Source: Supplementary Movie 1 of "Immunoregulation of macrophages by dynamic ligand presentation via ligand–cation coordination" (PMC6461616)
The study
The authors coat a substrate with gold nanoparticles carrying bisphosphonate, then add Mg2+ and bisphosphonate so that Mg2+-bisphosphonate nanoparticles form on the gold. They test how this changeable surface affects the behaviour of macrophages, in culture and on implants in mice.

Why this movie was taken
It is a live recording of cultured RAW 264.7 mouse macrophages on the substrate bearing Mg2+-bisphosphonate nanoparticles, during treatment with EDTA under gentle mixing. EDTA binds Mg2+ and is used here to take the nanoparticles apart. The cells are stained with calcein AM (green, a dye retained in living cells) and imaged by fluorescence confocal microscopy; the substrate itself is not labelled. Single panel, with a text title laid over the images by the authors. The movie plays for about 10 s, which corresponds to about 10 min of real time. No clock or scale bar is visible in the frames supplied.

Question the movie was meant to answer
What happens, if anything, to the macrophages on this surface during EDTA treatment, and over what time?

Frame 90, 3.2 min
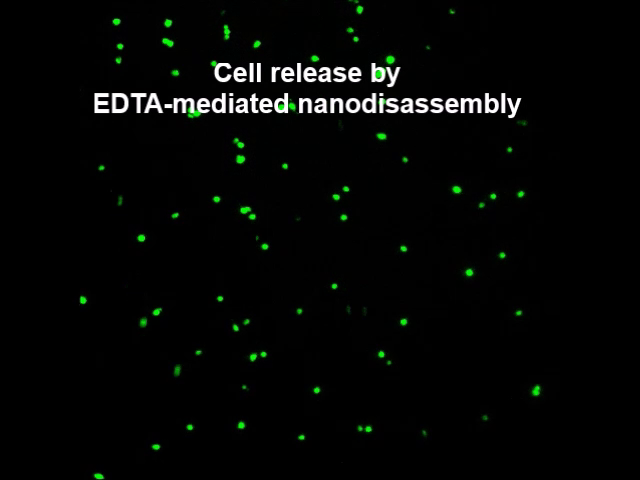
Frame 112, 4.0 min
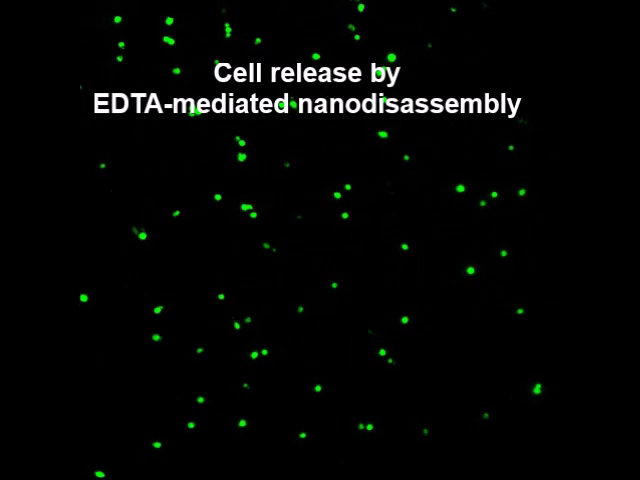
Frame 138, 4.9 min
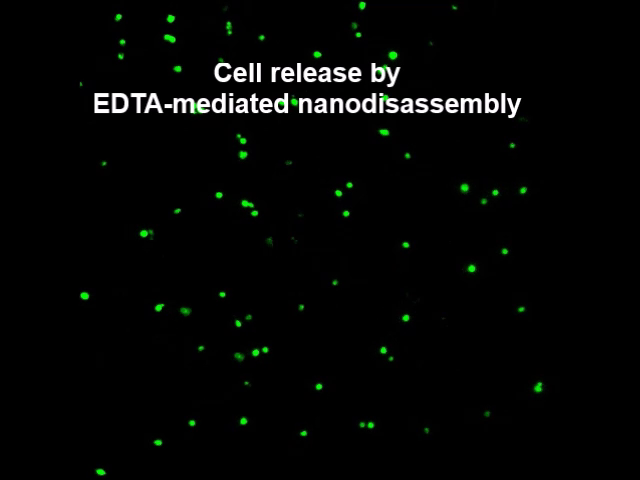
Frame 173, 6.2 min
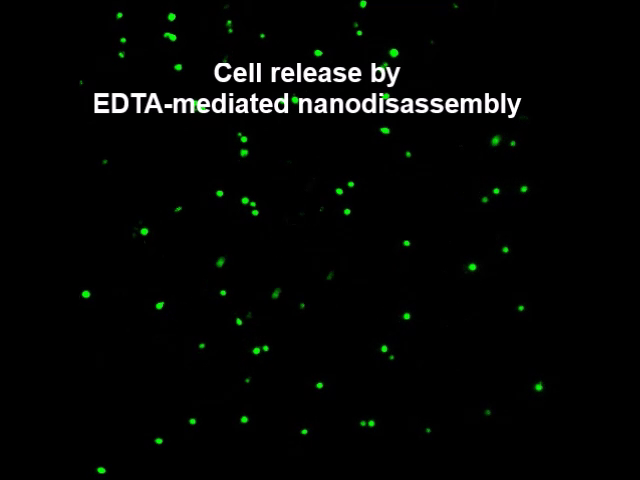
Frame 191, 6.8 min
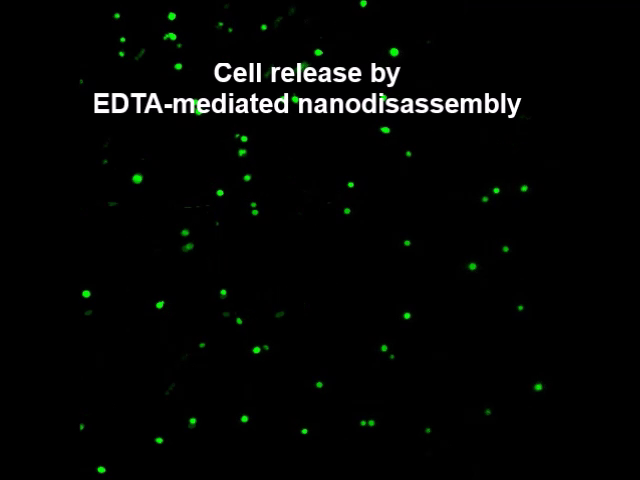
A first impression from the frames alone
A macrophage drops to a dim state abruptly, then fades away without leaving its site. Seen: this cell is bright at 3.4 min and much dimmer at 3.7 min. It stays at the same place as a small patchy remnant and is nearly undetectable by 6.2 to 6.5 min, while nearby attached cells stay bright. A second cell below it dims in the same interval but is later displaced. Inference: a fast drop followed by slow decay at a fixed site resembles dye leak through a damaged membrane at least as well as lifting. Some losses counted as release could therefore be permeabilisation or membrane tearing. Slow tilting out of the focal plane on a last tether is the main alternative.

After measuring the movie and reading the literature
A macrophage dims sharply, then lingers before vanishing
During EDTA treatment one attached macrophage lost about two thirds of its green signal in 10 to 20 seconds and stayed at its site as a dim patch for over two minutes; 8 of 39 isolated spots in the movie behaved in a similar two-stage way, and whether they were lifting off, tearing or leaking dye cannot be decided from one dye in one focal plane.

The tests that would name the cause (propidium iodide, a membrane label, a z-stack, an EDTA-free movie) do not exist for this recording, and the one pixel test available came out mixed. What follows separates the seen from the untested.

Seen: the named macrophage is steady for over three minutes, loses 64% of its signal across two distinct images (frames 94-103, 10-20 s), sits dim at its site for about 2.4 min, and is nearly gone by frame 182. Neighbours stay bright, so bleaching, focus and gain do not explain this cell. Of 39 isolated spots, 8 take a partial step and remain dim for at least 1.5 min; two are doublets losing a member. Six drop to a quarter or less in one step, so the same measurement also finds abrupt losses.

Untested: why. I compared each stepping spot with its own earlier image dimmed uniformly, as even dye loss would give, using 23 stable cells as the null. Four of 9 spots shift more than every stable cell, two of them doublets. The named cell's shift is matched or exceeded by 1 of 23, and its width is what uniform dimming predicts. Cells 14 and 54 dim in place. So leak, or lifting straight up, remains open for these. Cell D leaves what looks like a crescent after released cells pass, but its shift is not beyond the null, because the whole field moved then.

The clearest case against leak is cell 51: it dims at its site, brightens 1.68-fold with nothing touching it, and then moves away; stable cells rebound at most 1.44-fold. The second cell named by the first reader dims as fragments pass, then smears and moves off. Together these favour partial detachment, about 50%, over leak, about 30%; both figures are judgements, and neither is shown for the named cell.

The paper draws release as a whole cell leaving, counts detached cells and tests viability, about 93%, on cells already in suspension. Its snapshots seem to miss this cell (by eye). None of the figures I opened shows dim remnants.

The nearest work I opened, on HeLa cells, shows retraction fibres left on detachment and slow adhesion loss in EDTA; a review describes peeling. What is new here is only a per-cell time course in 8 of 39 spots, of modest interest. Imaging with propidium iodide and a membrane label in depth would settle the cause.

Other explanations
1. Calcein leak through a damaged membrane, about 30%. For: A keeps the width expected from uniform dimming (0.96) and cells 14 and 54 dim without unusual shift; cell 14 decays smoothly (exponential plus offset R2 0.92); 7% of detached cells are non-viable in the paper. Against: exponential to zero fits A (R2 0.74) and D (0.56) less well than with an offset (0.88 each, one more parameter), though a leak that reseals would give this; resealing needs calcium, which EDTA removes (established knowledge). Cell 51's brightening does not fit leak.
2. Tear with a dye-holding piece left: within the 50% above, not separable from tilting on a tether.
3. Field-wide focus, gain or bleaching, about 8% for A: neighbours are stable. But a field-wide shift at frames 46-76 (median ratio 1.03-1.04 left, 1.14 right) weakens the cases that step then, D and 14, whose null shifts are large.
4. Compression or frame blending, about 5%: real, and black level falls about 0.2 grey level during A's drop, but the dim state spans many distinct frames.
5. Death or dimming unrelated to EDTA, about 7%: there is no control movie. Supplementary Fig. 12 is an end-point count showing no net loss in EDTA-free buffer, which cannot show dimming over time.

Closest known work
Nearest: PMC10165398 (opened by keyword). HeLa cells detached with Accutase leave retraction fibres while rounding, and EDTA gives much slower loss of adhesions. Same: gradual adhesion loss, chelator included. Differs: no calcein trace, no macrophages, no dissolving surface. Left as new: only the per-cell time course of partial calcein loss in 8 of 39 spots on this surface, without a known cause.
PMC6857480 (opened by keyword): review; cells can peel off from one edge or lift off. General.
PMC13385270 (opened by keyword): platelet bodies detach under flow and leave anchored tethers. Differs in cell and trigger.
PMC11365101 (opened by keyword): MDCK cells in trypsin/EDTA show negligible propidium iodide entry, leakage of small solutes only; bears against leak, in another cell type.
PMC5861730 (opened by keyword): measures calcein efflux from cells permeabilised by electrical pulses; shows leak is possible once a membrane is damaged.
PMC9299442 (opened by keyword): mouse macrophages harvested with EDTA; viability 70.77% in tightly adherent EDTA-treated samples before dead-cell removal; end point, with scraping or pipetting.

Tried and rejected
Asymmetry as proof of lifting: rejected. Only 4 of 9 spots exceed all 23 stable cells, two of them doublets; A, B, D, 14 and 54 do not. Width as a discriminator: A fits uniform dimming; spots 14, 27, 51 and 67 are slightly narrower than the stable range, A, B, D, 12 and 54 are within it. Rebound: the automatic values for 47 and 51 (57 and 7.4) include passing material after loss and were not used; 51's rebound at its site was checked by eye. Other rebounds (1.02-1.44) lie within the stable range. Single exponential to zero: poorer than with an offset, which has an extra parameter. Bleaching, gain, focus: rejected for A only. Collisions as the general cause: nothing visible at A. Spot 20 dropped because title lettering falls in its window. Literature searches gave no direct match.

